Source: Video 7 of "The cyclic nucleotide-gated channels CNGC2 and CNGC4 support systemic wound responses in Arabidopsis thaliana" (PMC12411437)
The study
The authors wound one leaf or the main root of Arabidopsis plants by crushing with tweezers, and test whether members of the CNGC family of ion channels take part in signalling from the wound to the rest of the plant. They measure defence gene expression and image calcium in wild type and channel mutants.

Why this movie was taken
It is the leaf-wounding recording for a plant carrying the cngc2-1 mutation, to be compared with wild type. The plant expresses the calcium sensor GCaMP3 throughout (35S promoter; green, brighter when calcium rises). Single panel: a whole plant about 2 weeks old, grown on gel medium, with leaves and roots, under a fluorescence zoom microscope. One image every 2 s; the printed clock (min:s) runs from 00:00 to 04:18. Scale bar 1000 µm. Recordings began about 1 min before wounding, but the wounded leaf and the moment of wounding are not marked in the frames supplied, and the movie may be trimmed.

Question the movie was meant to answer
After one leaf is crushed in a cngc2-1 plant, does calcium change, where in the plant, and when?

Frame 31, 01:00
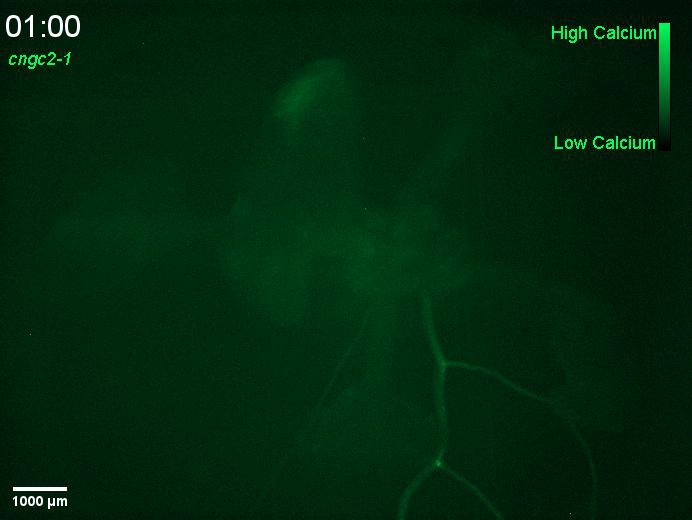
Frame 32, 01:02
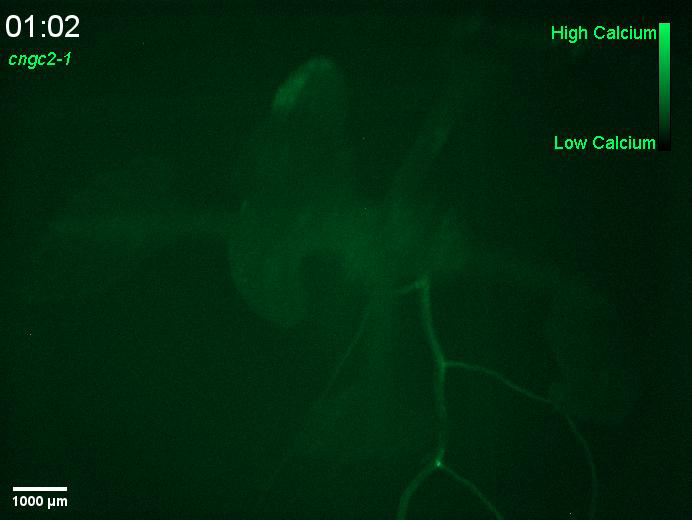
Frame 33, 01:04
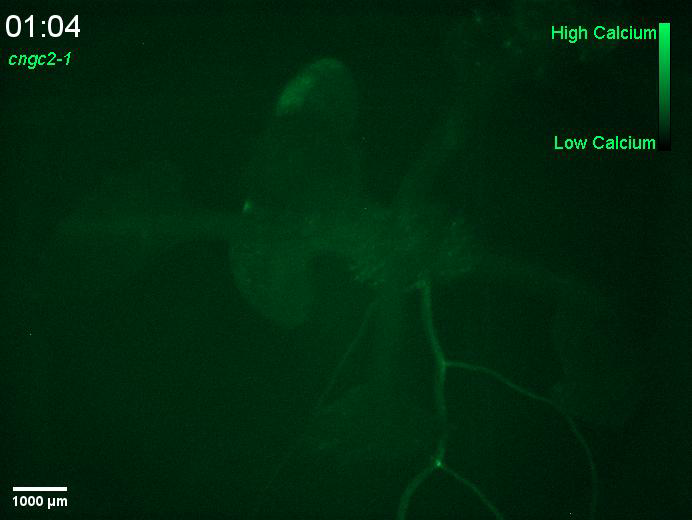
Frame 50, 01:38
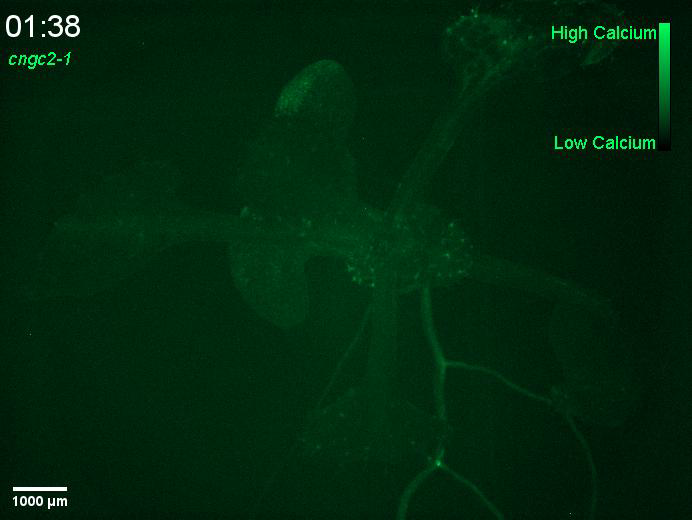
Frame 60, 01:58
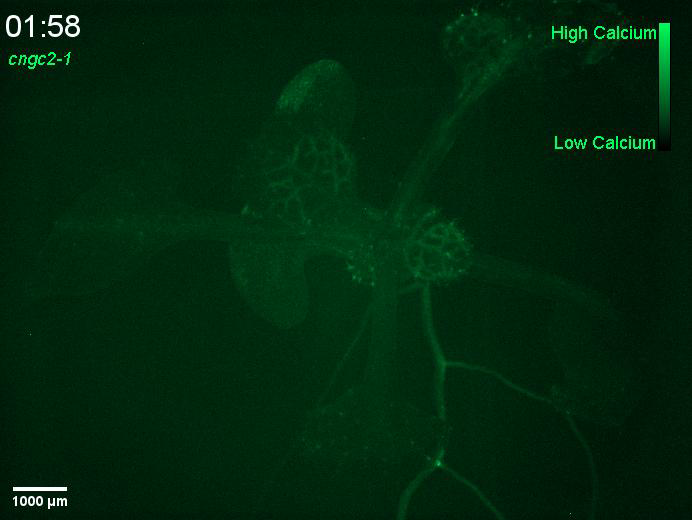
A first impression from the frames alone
The visible petiole front looks too slow to have triggered the young leaf. Frames: the front advances about a millimetre down the upper petiole between 01:26 and 01:38, roughly 70 µm/s. The remaining path to the shoot is about 2 mm by the scale bar, which would take nearly another half minute at that speed. Yet the young leaf's veins begin to rise at about 01:40, when the lower petiole is only faintly bright. Inference: either the front accelerates several-fold below the blade, or a faster hidden messenger (pressure, electrical or bulk flow in deep vessels) runs ahead of the visible calcium. The visible front could then be a slower local consequence. Weak signal in deep petiole veins could also hide the true front.

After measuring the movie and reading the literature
Slow petiole edge is not the leading signal
In this one cngc2 mutant plant a thin, faint calcium rise was already present along the stalk of the crushed leaf a few seconds before the young leaf lit up, so the slow bright edge higher up was not the leading signal and the timing alone does not call for a hidden messenger.

Crushing one leaf raises calcium in its stalk and then in younger leaves. The first reader saw a bright edge creep down the upper stalk at about 70 µm/s, judged it too slow to have reached the shoot, and proposed an acceleration or a faster invisible messenger. The reader also noted that weak signal in deep veins could hide the true front.

First, the limits. This is one cngc2-1 plant, a signal of a few grey levels, and one image every 2 s. In this movie the lead I report holds only at low thresholds: the stalk base precedes the young leaf by 3 frames at 1.5-2 levels and 1 frame at 3, ties at 4, and follows it by 2 frames at 6. A stretch near 90-110 px is late. Cause and driver are untested: no cutting, pressure or voltage data.

Two reported facts hold. Wounding falls at frames 31-33. A bright edge moves about 0.7 mm at 45-60 µm/s, depending on threshold. Young-leaf veins begin to rise at frames 49-52 after drift correction.

What was missed is the lower stalk. Frames 43-48 minus 34-40 show a thin line along the whole stalk to the rosette. Applying one ridge-selection rule to the wounded stalk and to six control strips (three unwounded stalks, three pieces of medium) gives 1.54 levels against at most 0.17 at frames 44-46, and 2.48 against at most 0.32 at frames 47-49. At frames 41-43 it is no better than a control, so I withdraw any start earlier than about frame 44. Drift could fake 0.09 levels. Tissue beside the strand rises much less.

In the four other leaf-wound movies (Col-0, cngc4, cngc19, cngc20; one plant each) the strand reaches the stalk base before the responding leaf in 8 of 8 leaves at 4 and 6 levels. At 2 levels it is 7 of 8, with one tie in a moving cngc20 leaf. A slow whole-width edge trailing the strand is seen in 2 of 4.

The best reading is a faint fast strand, probably the vascular bundle, followed by a brighter, wider, slower signal. The estimated 225-390 µm/s lies in the published 100-500 µm/s for vascular waves. The timing therefore does not require a hidden messenger, though one driving the strand is not excluded.

The source paper states vascular-first spread and dim reporter signal and plots leaves and root, not stalks. Fast vein then slow outward spread is already known, so interest is low.

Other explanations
1. A faster hidden messenger that outruns all petiole calcium: about 7%. For: lead at the base is 0-3 frames at 1.5-4 counts and reversed at 6; 2 s sampling; calcium onset always lags its cause. Against: strand is above the null before the young leaf, so there is no gap to fill. Whether pressure, voltage or flow drives the strand itself is untested.
2. One front that accelerates below the blade: about 9%. For: near-simultaneous onsets over the lower 1.5 mm and a late stretch at 90-110 px. Against: strand at 70-90 px is up 2.2 counts by frames 45-47; the slow speed comes from thresholding the full-width signal.
3. Drift, selection bias or compression artefact: about 3%. For: few grey levels. Against: drift at most 0.09 counts; 6 of 6 control strips with the same selection stay at or below 0.32 in frames 44-52.
4. Route outside the petiole (gel, air, shaking): about 1%. The three unwounded petioles stay flat through frame 52; not otherwise tested.

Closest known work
PMC9586480 (opened at keyword passages), nearest: vascular calcium waves about 100-500 µm/s (others 60-1000), 10-100 times faster than local and distal waves that spread outward, consistent with bulk flow plus dispersion. Same: fast vein signal followed by slower outward spread; my 225-390 µm/s is in range. Differs: mainly cotyledons, not a cngc2-1 petiole. Left as new: only the petiole timing of one cngc2-1 plant.
PMC12054841 (opened at keyword passages): poroelastic mass flow carrying elicitors can account for systemic calcium. Model; concerns the driver, which this movie does not test.
PMC12411437 (source, opened): vascular-first spread, limited lateral spread in cngc2/cngc4; no petiole onset comparison found.
PMC5601289, PMC6872641 (not opened; search abstracts only): xylem transport models of variation potentials.

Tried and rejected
Full-width kymograph alone: mixes strand and surrounding tissue. First masks: wide, early change-points; replaced by ridge from later frames with flank and drift controls and a selection null, which also made me drop the frame 41.5-43 start. Path 108-127 px excluded: a bright spot off the ridge fades there. 90-110 px is late, perhaps ridge misplacement at the bend (untested). First cross-movie table had no drift correction and its Col-0 path ran past the petiole base: there the last point (frame 45-47) was at or after the young leaf (44-47), and cngc20 leaf N appeared at frame 39-42, before or with the strand base. Redone with a shortened path and stabilised leaves: Col-0 base 38 vs young 44-46; cngc20 base 42 vs leaf N 42 (2 counts), 47 (4), 49 (6), and by eye about frame 48. A check failed (library argument); a check stopped after its main output.

